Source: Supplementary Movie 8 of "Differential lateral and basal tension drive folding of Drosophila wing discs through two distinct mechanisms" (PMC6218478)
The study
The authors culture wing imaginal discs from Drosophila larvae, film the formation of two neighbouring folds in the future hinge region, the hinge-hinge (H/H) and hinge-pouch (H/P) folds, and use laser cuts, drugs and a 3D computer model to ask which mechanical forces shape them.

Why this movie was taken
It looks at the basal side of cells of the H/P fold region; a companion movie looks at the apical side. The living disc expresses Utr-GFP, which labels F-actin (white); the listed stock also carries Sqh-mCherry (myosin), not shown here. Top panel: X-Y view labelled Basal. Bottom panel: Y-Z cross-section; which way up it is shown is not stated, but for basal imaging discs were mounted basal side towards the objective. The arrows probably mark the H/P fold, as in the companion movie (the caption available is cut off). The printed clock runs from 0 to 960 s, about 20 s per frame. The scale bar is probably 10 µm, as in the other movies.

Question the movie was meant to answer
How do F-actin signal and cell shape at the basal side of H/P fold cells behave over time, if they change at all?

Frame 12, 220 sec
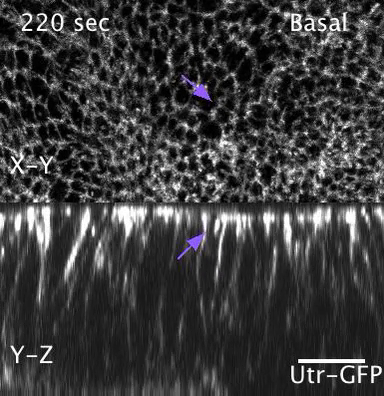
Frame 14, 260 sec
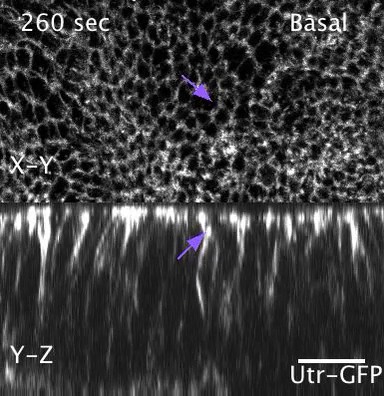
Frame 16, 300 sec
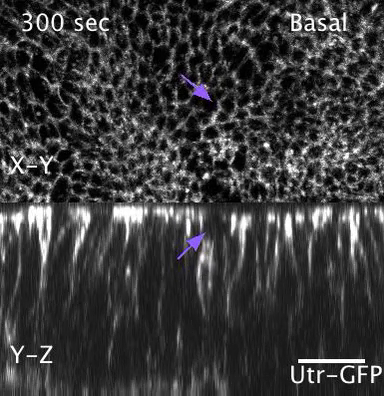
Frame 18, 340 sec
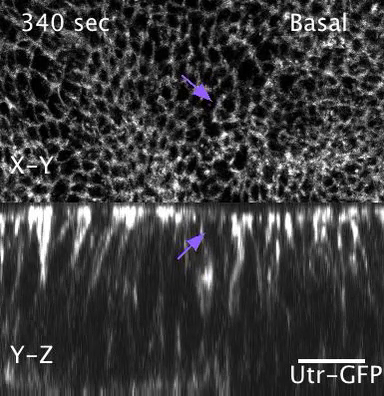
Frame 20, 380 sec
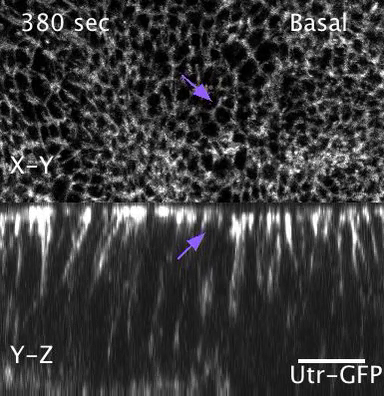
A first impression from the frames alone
An F-actin-lined profile pinches shut, pulls away from the basal surface and leaves a gap that closes again. Seen: two lateral borders close together from 260 to 320 s and merge into a compact spot by 340 s. Their basal tip lies progressively deeper, the basal band above empties, and a large actin-poor area opens in the surface view, then mostly closes by 380 s. Inference: a single cell's basal process detaches or retracts under lateral contraction and neighbours briefly cover its site. If so, lateral tension acts as discrete withdrawals of single cells and is not spread evenly along the fold. Early mitotic rounding, cell extrusion, or a profile sliding out of the section are alternatives.

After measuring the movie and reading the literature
Actin patch runs inward above a brief gap
Once in this film of a folding fly wing disc, a bright actin patch travels from the basal side into the tissue within about two minutes while the basal actin above it fades and returns; this most resembles the lateral contraction pulses the paper already reports, and does not show that a cell let go of its base.

What could not be tested comes first. Movie 8 shows actin only, in one section of one disc. Membrane, attachment, myosin, cell height and neighbouring sections are not available, so neither detachment nor contraction is shown directly.

What is seen is one clear event. At the H/P arrow two actin-lined borders close together from 260 to 320 s, and a bright patch moves away from the basal surface at 0.068 µm/s, about 6.7 µm in 100 s. Its signal rises threefold and is gone by 400 s. Meanwhile basal actin above it falls by about 60 per cent while a control band stays flat, and an actin-poor area of about 15 µm² opens in the surface view at the matching rows. It is largely closed by 440 s. This is the deepest basal loss of the movie, although other surface sites come near it late in the movie (0.27 against 0.35 and 0.40). Drift, repeats and bleaching do not explain it.

The single-cell detachment reading is not supported. In Movie 6a, one patch leaves the apical band and the border behind it dims to near background, yet the apical surface persists. A moving actin patch is therefore not a cell tip. In the same panel a second patch rises from the basal side, and the basal edge is drawn in by about 1.5 µm and returns while the neighbouring edge stays put. The source paper reports such lateral F-actin flow and height pulses, and its Fig. 6c,e shows a pulse with a basal indentation and recovery in about 250 s. I therefore favour one of these pulses, seen from below, at about 0.68.

Several measurements weaken the match. The apical band in Movie 6a keeps its actin, unlike the basal band here. The rising Movie 6a patch dims as it moves. No actin-lined dimple is visible under the gap. A patch about 24 µm from the arrow also shifts inward, so motion is not specific to the fold. An earlier patch at the same place has only a weak gap. None of three other movies shows the whole combination.

A gap of 15 µm² exceeds the single basal areas plotted in Supplementary Fig. 7, which suggests several profiles or a dipped surface; this is inference. Mitotic movement is much slower. Leaving the section may add to the final fading. Reversible detachment stays possible at about one in eight, given the rounded cap, the unlabelled space beneath the surface and known detachment in the wing margin fold.

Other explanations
R1. Reversible withdrawal of one or a few basal processes: 0.13. For: rounded basal cap and an unlabelled space to the surface, strong basal actin loss. Against: Utr-GFP marks neither membrane nor attachment; 15 µm² exceeds the roughly 1-7 µm² single basal areas plotted in Supp. Fig. 7k,o, so not cleanly one cell.
R2. Profile slides out of the section: 0.10. For: spot blurs and fades after 360 s; only one section is shown. Against: the surface view opens a gap at the same place and time; no drift.
R3. Mitotic apical movement: 0.05. Against: about 11 min of directed movement in 72 h discs, versus about 100 s; no round apical profile in this section. Rounded apical cells do occur in Movie 7.
R4. Extrusion or death: 0.02. The site refills and no body is seen leaving.
R5. Imaging artefact: below 0.01.

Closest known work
Nearest: PMC6218478 (source, opened): same tissue, marker, lateral F-actin flow, minute-scale height pulses, basal indentation in Fig. 6c. Left as new: only the short loss of basal actin above an apicalward patch, n = 1.
PMC11961693 (opened in passages): wing margin cells of late discs shorten and detach from the basement membrane with low integrin and high basolateral F-actin; shown with membrane marker and Perlecan, different fold, not shown as a two-minute reversible event in the passages read.
PMC5110244 (opened in passages): zebrafish retina, episodic basal contractions and basal membrane indentations; no lateral travel in the passages read.
PMC7342018 (opened in passages): mitotic apical movement in wing discs, slower.
PMC6658619 (abstract only): apico-basal actomyosin tether in dying leg disc cells.
PMC13042197 (abstract only): cyclic detachment of basal actomyosin bundles in ascidian notochord.

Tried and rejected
Drift, repeated frames and bleaching rejected. Automatic spot detection returned too many static spots and label text to give a pulse rate. Dark-area size alone is not diagnostic. The 'top edge' measure of the profile was spoiled by the arrow. Apical-edge tracking was too faint for cell height. The Movie 6a basal-edge value at columns 66-80 (358 to 323 px) is dropped because the printed label may overlap it. The claim that fold-distant columns show no moving patches is withdrawn (column 43; a slow deep drift at columns 168-192 too). No literature match for basal process retraction in folding wing discs.

